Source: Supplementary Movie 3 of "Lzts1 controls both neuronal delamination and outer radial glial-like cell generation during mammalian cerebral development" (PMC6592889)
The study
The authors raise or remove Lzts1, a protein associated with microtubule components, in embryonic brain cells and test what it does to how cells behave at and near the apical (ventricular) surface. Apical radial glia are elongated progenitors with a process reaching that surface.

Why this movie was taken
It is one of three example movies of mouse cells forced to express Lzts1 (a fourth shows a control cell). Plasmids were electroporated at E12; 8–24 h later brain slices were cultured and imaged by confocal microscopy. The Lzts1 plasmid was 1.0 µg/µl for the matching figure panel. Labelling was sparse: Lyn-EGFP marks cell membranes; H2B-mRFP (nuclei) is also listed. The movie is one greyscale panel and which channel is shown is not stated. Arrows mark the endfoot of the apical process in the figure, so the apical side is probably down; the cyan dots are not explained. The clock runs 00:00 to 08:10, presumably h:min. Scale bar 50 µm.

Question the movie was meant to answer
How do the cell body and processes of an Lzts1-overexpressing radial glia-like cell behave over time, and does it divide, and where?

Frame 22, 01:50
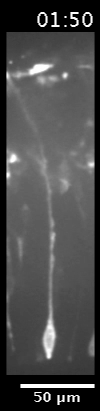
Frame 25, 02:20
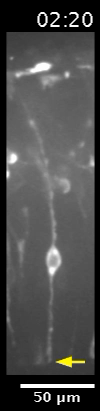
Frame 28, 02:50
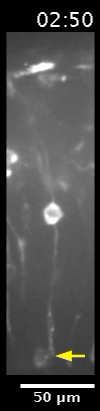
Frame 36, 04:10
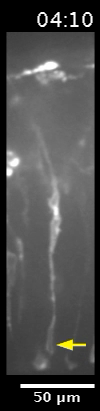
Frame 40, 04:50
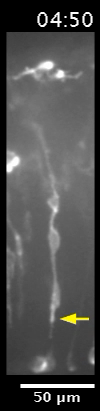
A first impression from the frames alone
Processes refill outward after cleavage, and apical withdrawal starts when the refill arrives. Seen: around division (03:00-03:40) the middle apical process is nearly invisible while its last stretch near the tip stays brighter and beaded, and the basal process is also faint. Both regain membrane signal near the daughters from 03:50. By 04:10 the apical refill joins the distal segment, whose end then looks widened with two edges, and by 04:30 the bright tip has withdrawn strongly. Inference: withdrawal may depend on post-mitotic delivery of membrane, motors or microtubules rather than on the tension of the jump, which the process outlasted by about two hours. The timing may be coincidental in one cell.

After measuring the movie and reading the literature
Thinned cell process refills after division, then shortens
While a brain progenitor divides, its long arms thin to faint threads and afterwards bright membrane refills them outward from the daughter cells; in one cell the lower arm's tip starts to withdraw in the 10-minute step when the refill reaches it, but no other cell filmed repeats that link.

What is missing comes first. Only one cell shows an apical thread still attached during a displaced division, sampled every 10 minutes without z-stacks or cytoskeletal markers. Whether refill causes withdrawal is therefore untested here.

The progenitor sends one process down to the ventricular surface and one up. Its body jumps about 50-60 µm away from the surface, then divides, still tethered below. The first reader saw the processes fade around division, refill from the daughters, and the lower tip withdraw when the refill arrived.

The fading and refilling are real, and occur in 3 of 3 filmed divisions. Middle apical signal falls from about 55-70 to 7-9 grey levels above background and returns to about 45; signal summed across the process falls roughly fourfold. Top and left reference structures remain sharp, and the thread is first dim while still narrow, so this is mainly thinning. Against that, the profile widens to 7-9 px at 03:10-03:30 and a small arc blurs, so haze or focus contributes. Fading starts with the jump, before cleavage. The refill edge descends at about 1.8 µm/min from 03:50 to 04:20.

The withdrawal needs correcting. At 04:10 the front was still about 34 µm from the end, which had not clearly moved. At 04:20 the front had reached the distal segment and one strand had shortened, while a fainter strand lingered below the bright tip until 04:50. The arrow passes from the faint old end to the blunt bright tip, which exaggerates the withdrawal. A two-edged end appears at 03:30, before the front. Arrival and first shortening do coincide within one interval, which is the one measurement in favour of a link.

As a general rule the dependence fails: 2 of 2 other withdrawing cells withdraw with no mitotic refill before it (Movies 1 and 2), and 0 of 2 other refilling cells then withdraw (Movies 2 and 4). The control's refilled process is basal, so it does not test the apical thread directly. That withdrawal outlasts the jump does not exclude actomyosin, which the paper links to Lzts1-driven apical constriction.

Fig. 6c shows this cell, and the text says the apical daughter keeps a thin apical process for a while; no front is described. The nearest paper, on human radial glia, already reports basal fibres thinning to varicosities in mitosis and thickening afterwards. Left as new is an apical version with a measured front and a one-cell coincidence. Faster z-stacks of many Type C cells with a junction marker would show whether detachment precedes or follows the front.

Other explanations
1. Refill delivers what triggers withdrawal. For: front and withdrawal coincide within one 10-min frame, 1 of 1 cell. Against: withdrawal without refill in 2 of 2 cells (Movies 1, 2); in the control (1 cell) the basal process refills and the cell keeps its attachment, though that is not an apical thread. These refute refill as a requirement for withdrawal in general, not as a local trigger here. About 0.12.
2. The bright tip is the inheriting daughter's regrown process stopping short of the surface beside the old thread, which is then lost; so part of the 'withdrawal' is a change of structure. For: a thin strand persists beside/below the blunt tip at 04:20-04:50; in Movie 2 the refill stops near y207-210, a little above faint mitotic spots at about y222-226, which are near noise. Against: strands are 3-5 px apart, near resolution, and the front does travel along the old thread. About 0.4, compatible with the main explanation.
3. Focus loss. Against: top and left reference structures keep sharpness (Laplacian SD 5.7-6.3 and 8.3-8.5), integrated signal falls, and 2 of 2 other dividing cells also dim. For: FWHM of 7-9 px at frames 30-32 amid an out-of-focus haze; a small nearby arc loses sharpness (2.9 to about 1.2). About 0.1 as the main cause; a minor contribution is likely. The z-stack test cannot be run.
4. Display scaling or bleaching. Mean grey level rises smoothly (89.2 to 93 over frames 25-38): excluded as the cause.

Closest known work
NEAREST: PMC5290330 (opened; human neuroepithelium/radial glia): in M phase the radial glial basal fibre thins, is sometimes nearly undetectable except for varicosities, then is kept by one daughter, thickens and becomes detectable again along its whole length; 12 cells are described. Same: beaded thinning and refill. Left as new: an apical thread during a displaced division, a measured front speed, and its timing against apical withdrawal, all in one cell.
PMC6592889 (source, opened): thin apical process retained and later shortened.
PMC2398773 (opened): mouse basal progenitors withdraw the apical process before mitosis, so withdrawal does not need post-mitotic refill.
PMC5653239 (opened): chick apical abscission, with actomyosin/microtubule condensation before withdrawal; no mitotic refill in the passages read.
PMC7892903 (opened): review of delamination and Lzts1.
PMC6710321 (opened): review; M-phase varicosities and basal radial glia with apical processes.
PMC7619237 (opened): elongated cells keeping shape through mitosis; not radial glia.

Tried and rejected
Focus loss tested by reference sharpness, width and integrated signal: not the main cause, but widths of 7-9 px and the blurred arc count for it. Display change and bleaching: rejected. Phase-correlation drift: near zero for the top marker, unreliable in the lower crops because moving arrows and cells dominate. The automatic tip detector locked onto the neighbouring bright cell at y>353, so the end position was read from the enlarged view; this is a weakness of the withdrawal timing. The middle segment at frame 23 and the distal values before the jump include the soma and neck, so they are not clean process baselines. Movie 2's thin end is noisy; only the stall of the bright front is used. Not possible with these files: z-stack check, junction, microtubule or myosin markers, more Type C cells.

